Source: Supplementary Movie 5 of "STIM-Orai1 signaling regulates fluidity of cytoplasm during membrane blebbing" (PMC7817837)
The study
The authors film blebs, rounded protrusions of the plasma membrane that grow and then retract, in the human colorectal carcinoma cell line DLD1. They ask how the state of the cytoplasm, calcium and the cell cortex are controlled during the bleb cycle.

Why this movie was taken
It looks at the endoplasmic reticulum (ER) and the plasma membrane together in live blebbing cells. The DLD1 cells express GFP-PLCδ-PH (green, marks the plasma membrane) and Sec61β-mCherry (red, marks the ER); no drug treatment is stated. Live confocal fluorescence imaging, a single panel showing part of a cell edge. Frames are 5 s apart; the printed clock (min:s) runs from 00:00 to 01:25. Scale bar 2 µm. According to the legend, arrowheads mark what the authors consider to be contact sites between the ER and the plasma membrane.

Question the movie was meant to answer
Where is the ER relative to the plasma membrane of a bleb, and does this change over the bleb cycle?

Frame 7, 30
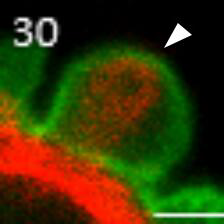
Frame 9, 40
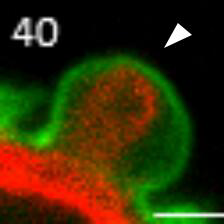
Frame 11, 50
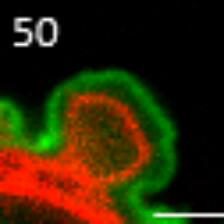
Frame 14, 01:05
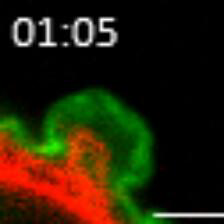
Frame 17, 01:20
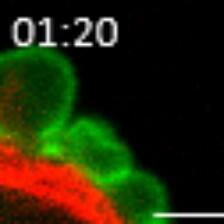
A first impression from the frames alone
The ER retreats as a brightened, smooth front that stays parallel to the membrane, as if swept inward by something growing from the rim. Seen: at 45 s the ER is a patchy mesh. At 50-55 s it becomes a brighter, continuous arc that follows the bleb outline, set back by a fairly even half micrometre or slightly more. The gap deepens to about 1 µm by 01:05. Inference: tension in the ER network or returning cytosol should give strands or a cone pointing at the base. A sharp, bright arc parallel to the rim is more like ER piled up ahead of a front that excludes it, for example an actin gel growing inward. Established: a cortex reassembles in retracting blebs, and related work reports a finer actin meshwork inside retracting DLD1 blebs. Actin is not labelled here, and one section cannot separate a compressed sheet from a change of focus.

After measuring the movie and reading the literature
ER pulls away evenly as a bleb retracts
As this one bleb shrinks, the ER inside withdraws about twice as fast as the cell surface and leaves an even ER-free rim; the same withdrawal appears in two other movies, but the smooth front does not always appear, and neither of two blebs where it could be measured shows ER piling up ahead of a moving wall.

What could not be tested comes first: no movie blocks actin regrowth in an otherwise normal retraction, and none shows a mesh at the ER front. The cause is inferred.

The first reader saw the ER in a retracting bleb become a smooth, bright arc parallel to the membrane and proposed that an actin gel grows inward and sweeps it. The geometry is real in this bleb. The gap grows from 0.45 µm at 40 s to 1.25 at 65 s, and its variation around the dome falls from 0.30-0.55 to 0.11-0.16. Membrane sharpness is steady from 45 s.

Withdrawal is general in what I could judge: 5 of 5 retracting blebs in three movies, two by eye only. The ER outruns the rim in 2 of 2 measured blebs, by about 1.9 and 1.7 times. The smooth front is less general: 3 of 5 by eye, and two Movie 7 blebs withdraw as a finger or cone, the shape expected of tension. Gap evenness does not cleanly separate these shapes.

The sweeping idea predicts accumulation. Neither measurable bleb shows it progressively. Here brightness steps up once by 16% and then levels off, while ER signal and area fall together by about 72%. In Movie 6 the ER front dims from 114 to 60, unevenly, with a rebound at frame 30. The hollow ring also exists before retraction.

Actin evidence is mixed. In Movie 6 the dense rim is about 0.5 µm thick and separates from the ER by up to 0.39 µm. A weaker Lifeact tail rises to 15-20% of peak at 0.8-1 µm, which favours a sparse mesh; but the membrane marker in Movie 5 shows a similar inward rise, so optics may explain it. In Movie 7, Lifeact in the ER-free zone is no higher with a cortex (40-49) than in one latrunculin bleb without a rim (46-53), where smooth ER also sits 1.5-1.9 µm back. Two expanding blebs in Movie 5 have comparable ER-free rims. An ER-free rim alone therefore does not indicate a gel.

I favour release of contacts and drainage into the cell body, with the returning cortex as a barrier (about 55%), over an inward-pushing gel (about 20%) or recoil alone (about 20%).

The source paper prints this bleb in Fig 4a, states that reforming actin inhibits ER-membrane contacts, and shows ER with actin in Fig 6 and Supp Fig 4. What remains new is small: even spacing in one bleb, and speed ratio and lack of progressive pile-up in two.

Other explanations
1. Actin gel growing inward and pushing the ER (first reader), about 20%. For: even gap; actin rim and ER exclusive; inner Lifeact tail; lower particle mobility in retracting blebs reported. Against: 0 of 2 blebs pile up; the dense rim stops short of the ER; Lifeact in the ER-free zone is 40-49 in the cortex-bearing Movie 7 bleb and 46-53 in a latrunculin bleb, no excess (Lifeact also reports unpolymerised or diffuse signal). One latrunculin bleb with no actin rim (rim/inner ratio 0.90-0.99, against 2.34-3.15 with cortex; a check, replacing) has smooth ER set back 1.5-1.9 µm. Two of two expanding blebs in Movie 5 have 1.5-1.85 µm ER-free rims. These show that an ER-free rim is not proof of a gel; they are not normal retractions.
2. Loss of tethers and recoil alone, about 20%. For: ER is pulled into points at contacts until they release (Movie 6); two Movie 7 blebs withdraw as a finger or cone, the shape the first reader predicted for tension; contacts persist in ezrin-KO and Rnd3 S240A. Against: those mutants alter actin as well, so they do not separate the causes.
3. Focus or section change, about 5% for the withdrawal, about 40% for the single brightening step: the ER section changes shape at 45-50 s and there is no z-stack.
4. Bleaching or display scaling: unlikely, interior ER flat at 35-55 s.

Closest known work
- PMC7817837, the source (opened): nearest. Same bleb, same detachment, same broad cause. Left as new: even gap (1 bleb), ER/rim speed ratio (2 blebs), no progressive pile-up (2 blebs).
- PMC13083957 (opened in passages): DLD1 blebs; says, citing others, that the cytoplasmic actin mesh returns in retraction, and that CaMKII complexes are excluded from the mesh. Same exclusion idea; no ER in the passages read.
- PMC13064307 (opened in passages): in coronin-null Dictyostelium an F-actin-filled hyaline front displaces the ER. Differs: extending front, not retraction.
- PMC9337749 (opened in passages): cortex reforms and can drive retraction; nothing on ER withdrawal found.
- PMC4632591 (not opened; abstract only): model of cortex and membrane retraction.

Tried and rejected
- First profile script crashed; redone. ER peaks in frames 4-6 hit the ray centre; peak and interior values there unused.
- First Movie 6 pass caught a neighbouring bleb (CV above 1, frames 32-35); repeated on fewer angles. Movie 6 lab-frame frames 25-31 are noisy (rays cross the neck; frame 29 ER jumps), so only 32-37 are used; on one ray the rim barely moved (0.30 µm).
- My earlier rim ratios for Movie 7 (1.26-1.77 and 0.71-0.82) used too narrow a rim window; replaced.
- I earlier contrasted a 'ragged finger' in Movie 7 with an even arc. Ragged is by eye: its gap CV is 0.12-0.25, not distinguishable from Movie 6 (0.13-0.32, frames 28-36). Evenness of gap is therefore not a sharp discriminator.
- Movie 7 frame 12 failed segmentation; its ER saturates, so brightness is unused. Its cortex-bearing measured bleb is 5-31 s after latrunculin, not a clean control.
- Ten searches found no paper measuring ER withdrawal in retracting blebs; weak evidence of absence.

